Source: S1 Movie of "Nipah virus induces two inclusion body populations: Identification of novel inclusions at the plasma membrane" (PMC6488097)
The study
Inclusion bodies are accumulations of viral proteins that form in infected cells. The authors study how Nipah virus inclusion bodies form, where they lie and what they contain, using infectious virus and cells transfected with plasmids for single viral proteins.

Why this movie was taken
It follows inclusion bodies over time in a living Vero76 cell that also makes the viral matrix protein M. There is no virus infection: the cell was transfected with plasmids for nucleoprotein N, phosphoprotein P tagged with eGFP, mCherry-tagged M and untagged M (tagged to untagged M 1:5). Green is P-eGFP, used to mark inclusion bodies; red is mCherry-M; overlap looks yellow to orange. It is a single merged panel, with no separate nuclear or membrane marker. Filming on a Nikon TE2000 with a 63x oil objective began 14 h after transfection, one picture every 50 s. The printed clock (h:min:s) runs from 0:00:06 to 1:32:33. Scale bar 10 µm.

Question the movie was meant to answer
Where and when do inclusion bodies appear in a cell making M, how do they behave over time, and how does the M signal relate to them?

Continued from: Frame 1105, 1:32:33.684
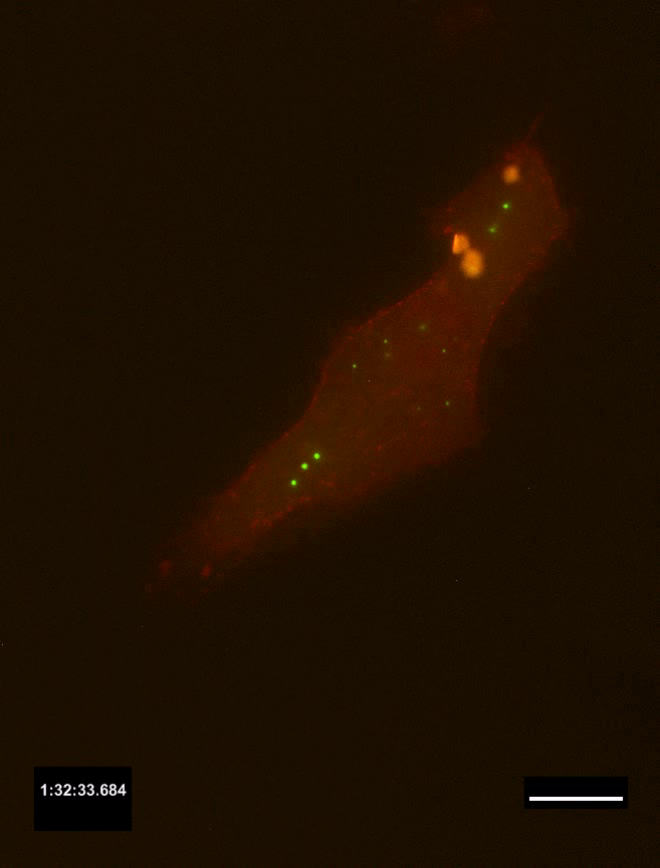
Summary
N and P form small inclusions without viral genome or polymerase, and M appears to add a second assembly site at the cell margin. At the start, about nine P-marked inclusions, under a micrometre across, lay scattered in the cytoplasm. M was enriched in the nucleus and in puncta along the margin. The small inclusions moved in stops and starts, met and usually parted; a few apparently fused (one pair by 15:05, another near 1:24), and none gained clear M. From about 45 min, bodies containing both M and P appeared at the concave neck margin, with another near the far end from about 50 min. They grew in place at a steady P-to-M ratio, with no visible inclusion merging into them, while dispersed P in the tapering half declined; the neck mass's growth slowed after about 1:10. Between 49:14 and 50:04 the nucleus stopped excluding P and began to lose M, and neither change reversed. The neck bodies came into contact by 1:06 but remained two-lobed to the end (1:32:33), while the small P inclusions kept moving.

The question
The movie answers partly. Small P inclusions were already scattered in the cytoplasm at 0:00:06, so their birth was not filmed; they stayed small and mobile, without clear M (0:21:43). Larger inclusions with overlapping M and P arose at or near the margin from about 45 min, are clear at 0:55:54, and stayed at those sites through 1:30:04 and 1:32:33. M signal therefore separates two populations. The companion movie without M (S2) shows only small mobile P inclusions, about a micrometre across at most, and no large bodies at the margin over a similar time. Together with work showing that N, P and M are all needed for peripheral, low-fluidity inclusions [PMC12711151], this supports a role for M, although each movie shows only one or two cells. Without a membrane marker or depth information, contact with the membrane is inferred. The bodies are about four times brighter in M than nearby cytoplasm and relatively richer in P, so blebs of ordinary cytoplasm are unlikely.

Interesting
1. The nucleus lost its P exclusion within one 50 s step, as nuclear M began falling over about 4 min, roughly 5 min after the first marginal bodies began. P entry with M loss, at unchanged edge sharpness, points to a failed nuclear barrier rather than M export or focus. Rupture and mitotic breakdown are both possible, though the cell never rounded. Confidence is moderate for barrier loss, low for its cause or any link to body growth. Test: a nuclear envelope marker and a nuclear-localised reporter, in cells with and without M.

2. A P inclusion touched or overlapped the M-and-P mass from about 1:09 to 1:26 without visibly mixing. The two kinds may differ in composition or material state, as their different fluidity in other work suggests [PMC12711151], or lie at different depths. Confidence is moderate for the lack of visible merging, low for the cause. Test: 3D imaging, photobleaching each kind, and following photoconverted P.

3. The marginal lobe of the neck mass ends with a straight, brighter outer edge, and its junction with the inner lobe is narrow at the end. M may order or anchor this side against the membrane in a gel-like body. Confidence is low; a folded margin could look similar. Test: a membrane dye, correlative electron microscopy, and M mutants defective in membrane binding or self-assembly.

